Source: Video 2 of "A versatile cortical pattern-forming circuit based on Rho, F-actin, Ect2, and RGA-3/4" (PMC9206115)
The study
The authors use starfish (Patiria miniata) and frog oocytes and embryos to test what the Rho GAP RGA-3/4 does in cortical excitability, the self-organised, changing patterns of Rho activity and F-actin that accompany cytokinesis. GAPs promote Rho inactivation; Ect2 is a GEF, which activates Rho.

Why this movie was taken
It shows a starfish oocyte after meiosis, expressing extra wild-type Ect2 at a dose chosen to drive cortical Rho activity, plus RGA-3/4 carrying a point mutation (R96E) that removes its GAP activity, tagged with mNeon (mRNA at 250 ng/µl in the needle). Left panel: mNeon-RGA-3/4 R96E alone, in grey. Right panel: active Rho alone, in grey, reported by mCherry-rGBD. Middle panel: merge, with RGA-3/4 in orange and active Rho in cyan/blue. Confocal, one superficial optical plane, 4 s between frames; the printed clock (min:s) runs from 00:00 to 06:40. Scale bar 50 µm.

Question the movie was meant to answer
How are GAP-dead RGA-3/4 and active Rho distributed at the cortex over time, how do the two signals relate in space and time, and what does Rho activity look like when this mutant is present?

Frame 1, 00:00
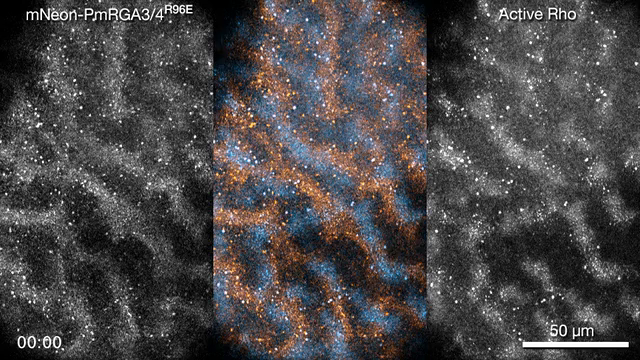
The surface of a starfish oocyte that has finished meiosis is an excitable sheet of plasma membrane and underlying actin cortex. Ect2 loads Rho with GTP, and active Rho is thought to promote its own further activation while driving F-actin assembly. In work on these cells, F-actin then brings in RGA-3/4, which speeds GTP hydrolysis by Rho and switches it off. Fast activation with delayed inhibition lets Rho activity travel as waves. Extra Ect2 pushes the cortex into this regime. The R96E mutant probably lacks the catalytic arginine finger, so it can report where RGA-3/4 goes without adding GAP activity; it might also compete with endogenous RGA-3/4, which presumably still acts.

The cortex is already patterned at the start. Active Rho occupies irregular bands roughly 10 µm wide, separated by low-Rho cortex that is especially dark in one half of the field. The mutant also forms bands, so losing GAP activity does not abolish its patterned recruitment. Its bands mostly run alongside those of Rho rather than on top of them, with partial overlap at their borders. That offset fits recruitment behind a moving Rho front, but one frame cannot show direction or order, nor whether Rho shuts off normally.

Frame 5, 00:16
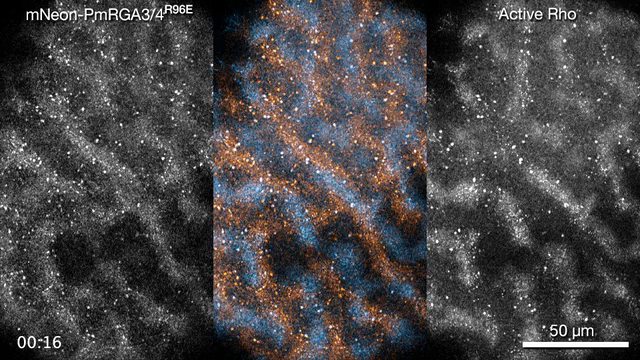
The cortex is carrying travelling waves, and the order is now clear: Rho activates first, then RGA-3/4 R96E arrives. The oblique part of the long Rho band moves about 6 µm toward the low-Rho half, while its curved lower limb moves the opposite way, into the dark strip at the edge of the field. The front therefore swings about its middle instead of advancing as one straight line. By 00:16 the mutant fills nearly the track Rho held at 00:00, so it lags by roughly 16 s. That supports the trailing recruitment suggested earlier, and shows that its delayed arrival does not require GAP activity. Probably the F-actin assembled behind the Rho front recruits it, though actin is not imaged here.

Rho activity falls along this abandoned track, so inactivation persists with the mutant present. Endogenous RGA-3/4 or other GAPs probably do this. Below the band, cortex that carried mutant signal loses it and becomes dark in both channels, so recruitment is also transient. A nearby dark patch low in both proteins gains Rho activity over about 8 s, suggesting that it has recovered and is excitable again.

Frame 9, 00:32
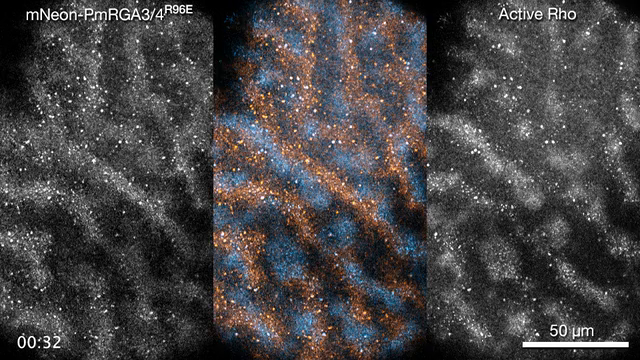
The cortex is completing its sequence: low-both patches become excitable, Rho fires, RGA-3/4 R96E follows, then both clear. By 00:32 the mutant lies along the track where the central oblique Rho band stood at 00:16, repeating the roughly 16 s lag. The shorter Rho bands beside it have also been replaced by mutant. The central Rho front has meanwhile travelled about 6 µm to one side, through cortex that carried little mutant, which gives a speed of roughly 0.4 µm/s. Its leading part is first diffuse, then sharpens over about 8 s, as expected if positive feedback amplifies a weak rise.

Nearby, two patches dark in both channels fill with active Rho, the larger starting from one edge and lighting up across most of its width within about 12 s. That breadth probably reflects neighbouring cortex recovering almost in phase, rather than active Rho being carried sideways. Elsewhere, mutant-rich cortex goes dark in both channels. The GAP-dead protein therefore prevents neither Rho shut-off nor re-firing at this dose.

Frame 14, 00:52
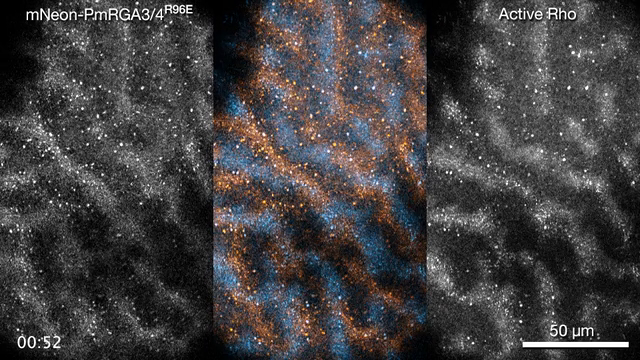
The cortex is now sending a second Rho wave behind the first, as expected when recovery lets the same excitable cycle restart. The central Rho band moves several micrometres toward the low-Rho half and meets the smaller of the two recently fired patches. RGA-3/4 R96E occupies the track Rho held at 00:32, so the mutant again trails by roughly 20 s or less. On the other side of the older mutant band, a diffuse rise in active Rho sharpens by 00:44 into a parallel oblique band. Two Rho fronts now run about 20 µm apart with mutant between them, probably because the second can advance only as cortex recovers.

Other patches differ in phase: dark cortex beside the central bands gains active Rho within 8–20 s, while a strip of mutant-rich cortex goes dark. The larger Rho patch fades and breaks up while mutant rises in it about 10 s behind Rho. A patch that fires almost all at once thus still runs through the same sequence as cortex crossed by a travelling front. Its shut-off is consistent with inactivation by endogenous GAPs.

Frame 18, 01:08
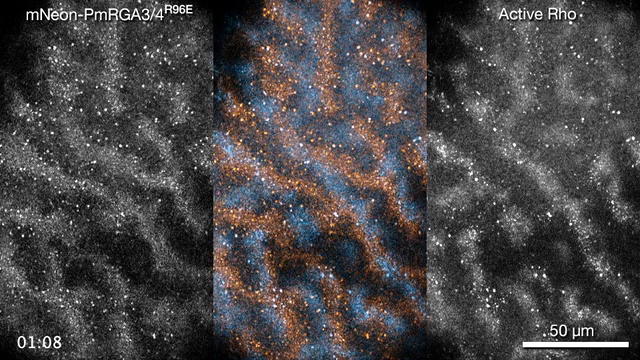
The cortex is merging neighbouring excitations into one longer wave. By 01:08 the second Rho front has moved about 6 µm toward the low-Rho half, into cortex that had little RGA-3/4 R96E at 00:52. It lines up with the Rho zone in the low-Rho half, so one oblique band now crosses much of the field. That zone was broad at 00:52 and narrowed as its trailing side lost Rho and gained mutant, which fits Rho shutting off from behind while its front keeps advancing. The first wave's track is now filled by mutant, as is an upright Rho band in the brighter half: the roughly 16 s lag holds.

One patch shows how long recovery takes. Central cortex loses its mutant by about 00:48, stays dark in both channels, and regains Rho at about 01:08, roughly 20 s later. The whole low-Rho half brightens in both channels at 01:08, probably from refocusing, but Rho in this patch more than doubles, so the re-firing is mostly real. Beside it, an already dark patch fills with Rho over about 8–12 s. Refractoriness probably fades as F-actin and its bound inhibitors disassemble, though neither actin nor endogenous RGA-3/4 is imaged.

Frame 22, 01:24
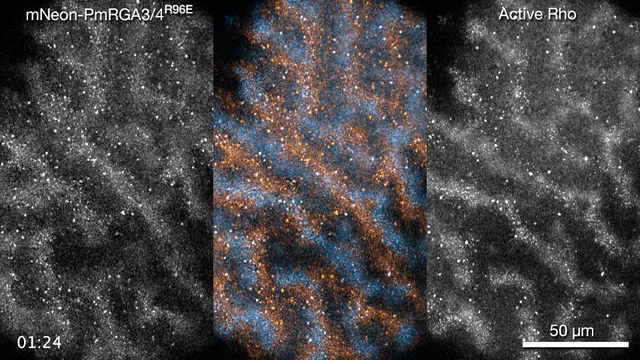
The cortex is firing again behind the last wave, and recovered patches are joining into a new front. The faint Rho rise at 01:08 was indeed re-firing: it spread across its dark patch by about 01:16. By 01:24 it has linked with the neighbouring short Rho zones into a winding oblique band, with RGA-3/4 R96E between it and the previous wave. Nearby firing sites probably coalesce because positive feedback bridges the recovered cortex between them.

The mutant now fills much of the long Rho track of 01:08, so its roughly 16 s lag persists. On the side away from the mutant, dark cortex gains Rho over about 8 s, as expected for a front entering excitable cortex. Another dark patch lights as a curved Rho band, while an adjoining strip loses mutant but stays mostly dark. Clearance of the mutant therefore does not trigger immediate firing; residual inhibitors, slow recovery or a lack of local triggering could explain the delay.

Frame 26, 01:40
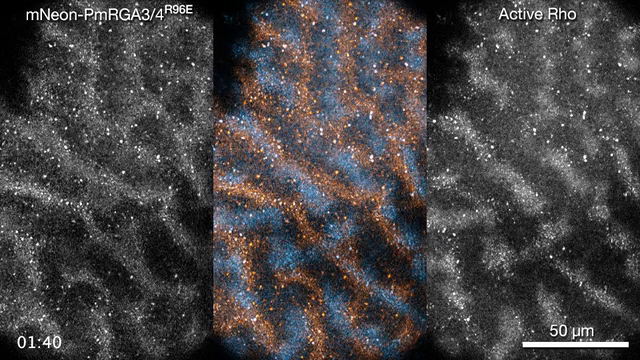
The cortex is breaking up its winding wave while the front behind it advances and another starts to fire. By 01:40 RGA-3/4 R96E fills much of the 01:24 Rho track, including the small curved band, so the roughly 16 s lag holds. Active Rho survives as separate segments. One narrows as its trailing side loses Rho and gains mutant, showing that joined fronts need not stay joined.

The following front moves several micrometres into cortex that carried little mutant at 01:24 and broadens as its far end enters cortex low in both proteins. About 20 µm behind it, a diffuse Rho rise sharpens into a new oblique band. This spacing, with fronts moving at roughly 0.35 µm/s, fits re-firing about once a minute, and the Rho pattern now resembles that of 00:40.

A large dark patch fills with Rho within about 8 s, while another Rho patch forms a crosswise bridge to a neighbouring segment, so excitation does not only follow the main wave direction. Elsewhere, mutant-rich cortex becomes dark in both channels but has not yet re-fired.

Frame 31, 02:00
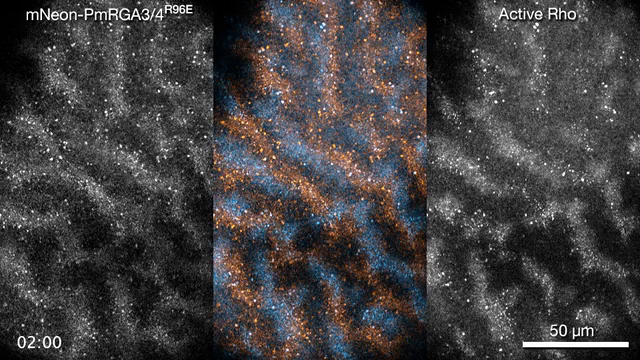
The cortex has moved both oblique waves on by about a third of a cycle. By 02:00 RGA-3/4 R96E lies on the two parallel Rho tracks of 01:40, while Rho has advanced about 7 µm toward the low-Rho half, into cortex that carried little mutant at 01:40. The whole Rho pattern closely repeats that of 01:00, site by site, so local cortex re-fires about every 60 s and does so in much the same arrangement. In the brighter half, an upright Rho band sharpens by 01:52 and is mutant-filled by 02:00.

In the low-Rho half, a large dark patch gains diffuse Rho over 8–12 s, then condenses into a band that joins Rho above and below. It probably narrows as inhibition erodes its trailing side. A thin Rho band nearby gives way to mutant within about 12 s.

Central cortex that carried mutant at 01:40 goes dark in both channels and has not re-fired by 02:00, again separating mutant loss from renewed firing. It went dark only about 12 s earlier, so it is probably still within an ordinary refractory interval.

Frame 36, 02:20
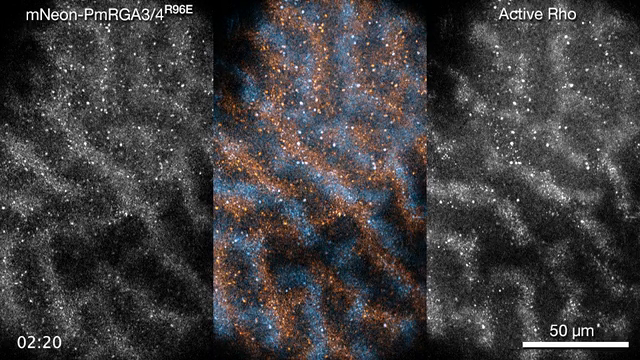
The cortex is re-igniting its quiet gaps while the oblique waves pass through another third of a cycle. By 02:20 RGA-3/4 R96E lies along both central Rho tracks of 02:00, the order seen throughout. The upper Rho wave survives mainly as a shorter segment about 7 µm closer to the low-Rho half; its rear has lost Rho and gained mutant.

The central cortex that was dark in both channels at 02:00 is now partly excited: diffuse Rho along its edge condenses into an oblique segment by about 02:12. Beside it, a patch that lost its mutant at about 01:48 shows Rho from about 02:09–02:12. It has thus been dark for about 20 s, as it was before its previous firing near 01:08, so this site keeps a steady refractory time. Another patch stays dark until about 02:16, then fills within 8 s and links to a newly fired band as a hook. Its neighbour's excitation may have triggered it, though independent recovery is possible. A nearby short Rho band fades, so Rho shut-off still works with the GAP-dead protein present.

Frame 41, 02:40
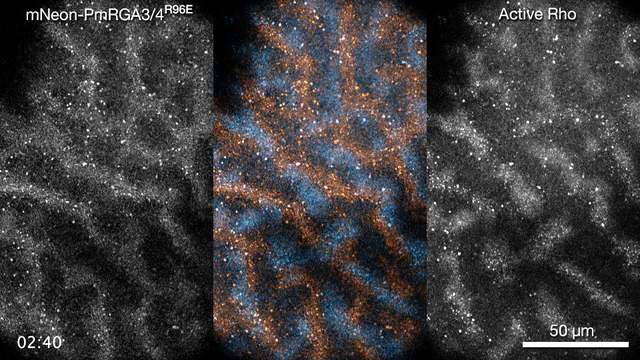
The cortex moves through another third of a cycle, starting a new wave behind the old one. By 02:40 RGA-3/4 R96E fills much of the two central Rho tracks of 02:20 and even copies part of the hooked Rho band, which has largely shut off. Recruitment therefore follows the local history of Rho activity, whatever its geometry, probably through the F-actin left behind.

The upper Rho segment broadens toward the low-Rho half between 02:28 and 02:40, entering cortex that has been free of mutant for about 20 s. Behind it, diffuse Rho condenses by about 02:36 into a fresh oblique band.

The dark central gap fills gradually, one part gaining Rho by about 02:28 and the adjoining part by 02:36–02:40, consistent with excitation spreading between unevenly recovered patches. In the low-Rho half, Rho sharpens into a thin oblique band in a strip previously low in both proteins. Beside it, mutant-rich cortex goes dark, so the narrow band may be confined by neighbours still recovering.

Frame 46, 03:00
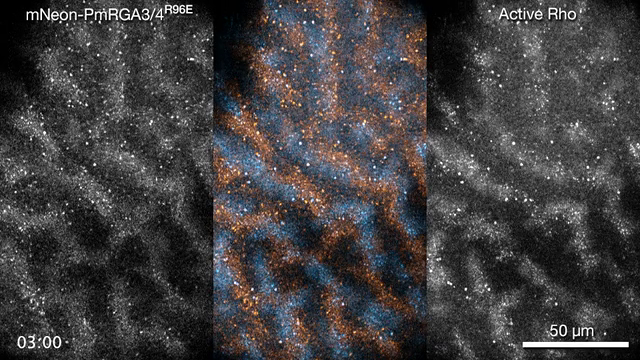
The cortex passes through another third of a cycle, with the largest dark patch in the low-Rho half now recovering and firing. This patch, low in both proteins at 02:40, gains diffuse Rho by 02:44–02:48 and condenses into an upright band by about 02:56; the whole low-Rho half also brightens in both channels then, probably from refocusing. The band joins a crosswise Rho segment that arose beside the mutant-filled corner, forming a hook. A hook of similar shape stood at the same place at 02:00, one cycle earlier. The neighbouring Rho patch inside the hook has meanwhile shut off and filled with RGA-3/4 R96E. Firing across a whole patch before narrowing again suggests near-synchronous recovery, followed by inhibition from one side.

Both central Rho waves move about 7 µm toward the low-Rho half, leaving mutant along their 02:40 tracks. The thin oblique Rho band is replaced by mutant by about 02:52, and the upright band in the brighter half sharpens, then gains mutant by 03:00.

Short Rho zones link into a winding band by about 02:52, then separate again. Beside it, formerly mutant-rich cortex becomes dark and stays so, probably still refractory.

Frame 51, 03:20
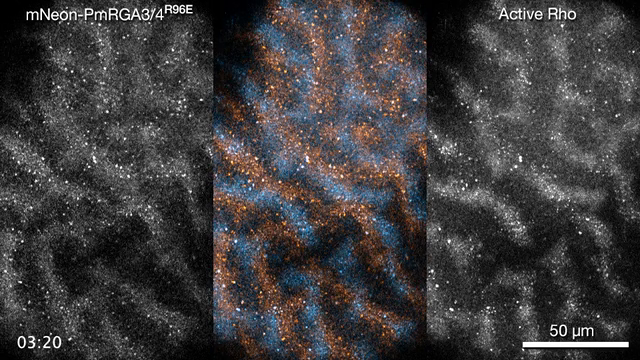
The cortex advances by another third of a cycle, and the central gap that was quiet at 03:00 is firing again. Active Rho rises diffusely there by about 03:08, roughly 20–25 s after mutant left, then condenses by 03:16 and joins the central wave as one long, bent oblique band. RGA-3/4 R96E now occupies much of that wave's 03:00 track. The second wave sharpens by 03:12 in cortex that was low in mutant at 03:00, and its far end extends crosswise by 03:20.

The Rho hook comes apart: its limb moves several micrometres into the neighbouring dark strip, and mutant fills the track behind it. Beside it, a dark patch enlarges as mutant clears around its edge and shows only a faint Rho rise from about 03:12–03:16. Another patch stays dark until 03:12, then gains Rho next to an upright band, probably triggered by it.

In the brighter half, a Rho spot becomes mutant-filled while Rho forms a curved band around it. Rho reaches the spot's near edge about 10 s after its centre and one flank about 16 s after, so the front sweeps round the spot instead of widening evenly. Neighbouring cortex firing in sequence could look the same.

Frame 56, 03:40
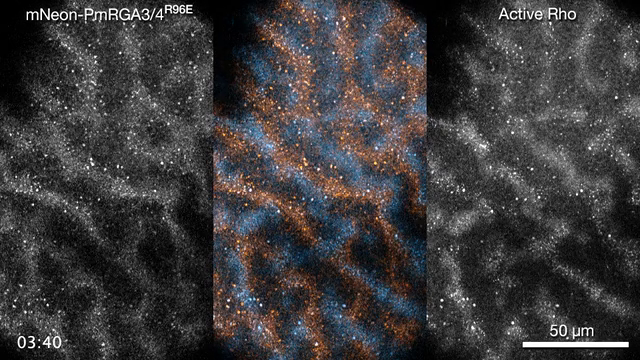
The cortex advances another third of a cycle, and the part of the low-Rho half that stayed quiet at 03:20 now fires. Its faint Rho rise strengthens by 03:28 and condenses by 03:32–03:36 into a thin oblique band, with RGA-3/4 R96E alongside it. Next to it, mutant clears by about 03:28 from a rounded patch that stays dark in both channels to 03:40. This patch was also dark for about 20 s before its firing near 02:48, so it is probably still refractory.

By 03:40 the mutant lies along both central Rho tracks of 03:20, copying even the crosswise extension, while active Rho occupies new bands toward the low-Rho half. A small Rho patch below shrinks within surrounding mutant and is mutant-filled by 03:40, as expected if inhibition closes in on it.

In the brighter half, the mutant-filled spot of 03:20 empties and mutant now curves around it, where Rho had curved. Rho reached the spot's last side only at about 03:24, some 30 s after its centre. The graded order supports a front sweeping round the spot, although graded timing of independent firing remains possible.

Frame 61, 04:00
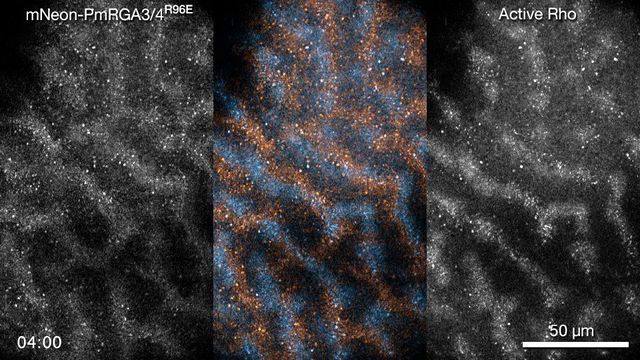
The cortex completes another third of a cycle, and the rounded patch that was dark in both channels at 03:40 now fires, so it was quiet only temporarily. Faint Rho appears there by about 03:48 and strengthens by 03:52–03:56. Meanwhile Rho rises just beneath the mutant's crosswise band and sharpens by 04:00 into a bridge that joins the tip of a central wave to the newly fired patch as an arch. Similar hooks occupied this place at 02:00 and 03:00, so the arch is a form the cortex rebuilds about once a minute, not a chance meeting. Because the patch lit a few seconds before the bridge sharpened, it probably recovered partly on its own rather than being ignited by an arriving wave.

Next to the arch, mutant-rich cortex goes dark in both channels by about 03:52 and is still silent at 04:00, although Rho is active on both sides. Active neighbours are therefore not enough, which favours lingering refractoriness over lack of a trigger. Along its lower flank, short Rho zones join into a long oblique band by 03:56. RGA-3/4 R96E replaces the thin Rho band of 03:40 by about 03:52, and fills much of both central Rho tracks by 04:00.

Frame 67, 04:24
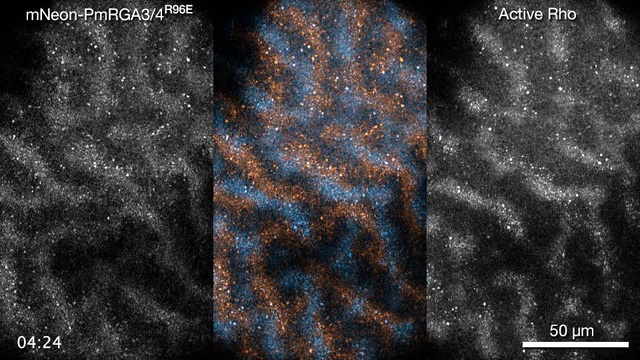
The cortex advances by about two-fifths of a cycle, and the silent patch beside the arch finally fires. It lost its mutant at about 03:50, stays dark in both channels until about 04:12, gains diffuse Rho at 04:16 and condenses into an upright band by 04:24. It was therefore dark for about 25 s. The same patch waited 20–25 s in each earlier cycle, so this is its usual refractory time and not an exceptional delay. That regularity favours slow local recovery as the pacemaker, though a late trigger from the arch remains possible.

The arch itself shuts off from its inner side: Rho shifts outward from its far limb into the neighbouring dark strip, while RGA-3/4 R96E fills the bend and limb by 04:24. Another dark patch fills with Rho by about 04:12–04:16 and joins the tip of a central wave, lengthening it. The long oblique Rho band of 04:00 becomes mutant-filled by about 04:12, then much of that track loses both signals. Just below it, dark cortex shows a new curved Rho rise by 04:20–04:24. The GAP-dead mutant still permits complete firing, shut-off and recovery.

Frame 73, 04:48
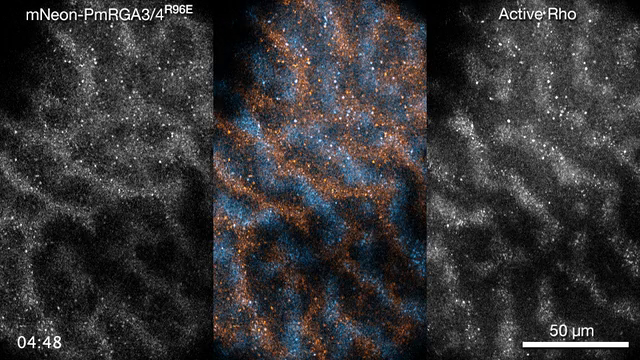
The cortex advances by about two-fifths of a cycle, and the patch that fired late beside the arch now completes the sequence. Its upright Rho band weakens by 04:32, and RGA-3/4 R96E lines much of that track by 04:36–04:40. The mutant begins to rise about 10 s after Rho, as it did at this site in earlier cycles, so both the recovery and the delay from Rho to mutant stay steady here.

Mutant fills much of both central Rho tracks of 04:24, while a new Rho band sharpens between them by 04:40. Ahead of its tip, a rounded dark patch gains diffuse Rho by 04:40–04:44 and joins the band by 04:48. The approaching wave may have triggered it, though independent recovery could also explain firing ahead of the tip.

The mutant-rich patch inside the former arch goes dark in both channels by 04:36, with only faint Rho later. Beside it, a thin oblique Rho band fires. The outer limb's Rho continues into the dark strip with mutant behind, while the curved Rho rise below breaks into small patches.

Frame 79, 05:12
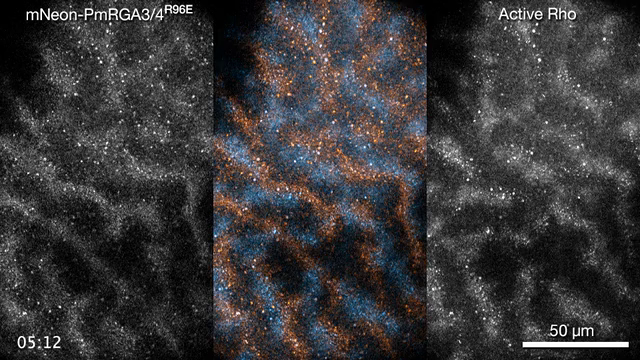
The cortex passes through about two-fifths of a cycle, and the central Rho wave joins a separately fired patch to rebuild the arch where it stood at 04:00. A small patch beside the wave's tip gains Rho by about 04:52, while a gap still separates them, and by 05:00 Rho bridges the two. As at 04:00, the patch lights first and positive feedback probably then closes the gap. The same arch at the same place a minute later shows that the spatial order of firing is kept from cycle to cycle. RGA-3/4 R96E enters the arch's inner side by 05:08–05:12, while Rho shifts outward and links with another isolated patch to form a descending band.

A long, thin oblique Rho band sharpens by 04:56–05:00 and is largely mutant-lined by 05:12, so its active phase is brief. The whole low-Rho half brightens in both channels at 04:56, probably from refocusing, so part of that sharpening is optical. Mutant also fills the outer limb and much of the central wave's 04:48 track, preserving the usual order.

On either side of the thin band's track, mutant clears to leave two large patches dark in both channels, probably refractory. Another dark patch below gains broad, diffuse Rho by 05:12, so renewed firing continues with the GAP-dead protein present.

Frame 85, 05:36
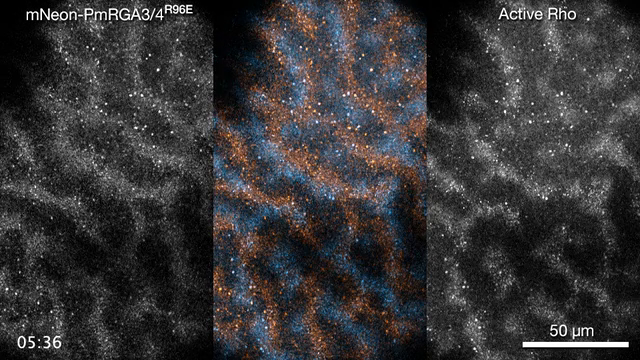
The cortex passes through about two-fifths of a cycle, and both large patches that were dark at 05:12 regain Rho activity, so their silence was temporary. One shows a faint rise from about 05:16 and condenses by 05:24 into a thin band, which extends obliquely through the low-Rho half by 05:36. The other stays dark until about 05:20, then gains broad, diffuse Rho from 05:24–05:28. The second patch also lost its mutant about 12 s later than the first, and each was dark for about 20–25 s. Their staggered firing therefore mostly carries over the phase difference of the previous cycle, although spread from the first could have helped trigger the second.

Between the thin band and the outer descending Rho band, mutant-rich cortex clears into a rounded patch dark in both channels by 05:32–05:36, probably the next refractory area. The broad Rho patch below shrinks by about 05:24, and RGA-3/4 R96E occupies much of it by 05:36.

The central waves sharpen into long bands by 05:24, one widening at the dark strip's edge. Mutant then invades this wide tip, so inhibition follows even where the front seems to stall.

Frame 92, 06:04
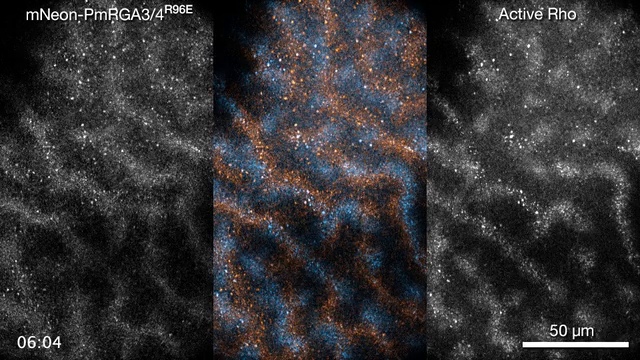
The cortex advances just under half a cycle, and the central wave that seemed stalled at the dark strip resumes. Active Rho moves from its wide tip into the strip by 05:52, then links back to the following central band to form a hook by 06:00–06:04. RGA-3/4 R96E fills the hook's inner side. Rho entered this strip near 03:04, 04:11 and 05:03 as well, so the pause is probably the strip's own recovery time.

The rounded patch that was dark in both channels at 05:36 shows faint Rho by 05:44 and a small patch by 05:56. It looks weak, but both signals have dimmed in this half and its Rho peak matches that of its previous firing, so this need not be a partial response. The neighbouring thin Rho band is replaced by mutant by about 05:52, as is much of the broad Rho patch beside it by 05:56. Between them, another Rho band extends obliquely through recently dark cortex by 05:56–06:00, then weakens and fragments by 06:04. Such narrow bands are probably confined by flanking cortex that has just fired.

Elsewhere, an advancing front merges with a separate Rho patch into a small arch, where an arch also formed at 04:00 and 05:00.

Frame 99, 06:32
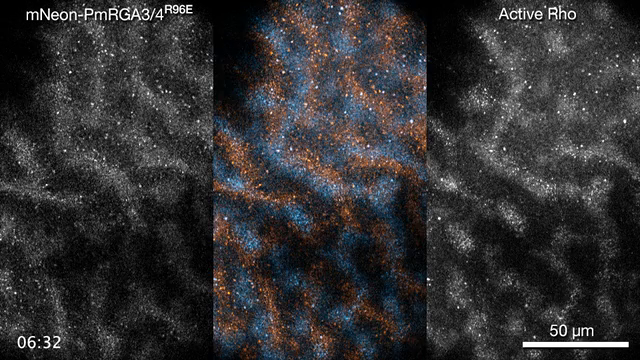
The cortex advances by just under half a cycle, and the pocket inside the former hook recovers and fires. Most of the pocket has already lost its mutant by 06:04; it is dark in both channels at 06:08, gains diffuse Rho by 06:12–06:16 and is broadly active by 06:24. RGA-3/4 R96E meanwhile reproduces the hook's outline. The pocket lies close behind that wave, yet its own dark interval is about 20 s, close to that of cortex elsewhere, so it needed no specially fast recovery.

Behind the hook, diffuse Rho sharpens by 06:24 into a long oblique band, which bends into the brighter half and meets the newly fired pocket by 06:28–06:32. The pocket lit before that junction closed, again suggesting local recovery followed by bridging.

The small arch shrinks to a Rho spot by 06:16, then gives way to mutant by 06:24. The dark patch beside it fires as a short oblique segment, whereas cortex beneath it stays mostly silent with faint Rho at its edges. Complete Rho shut-off and re-firing thus persist with the GAP-dead protein present.

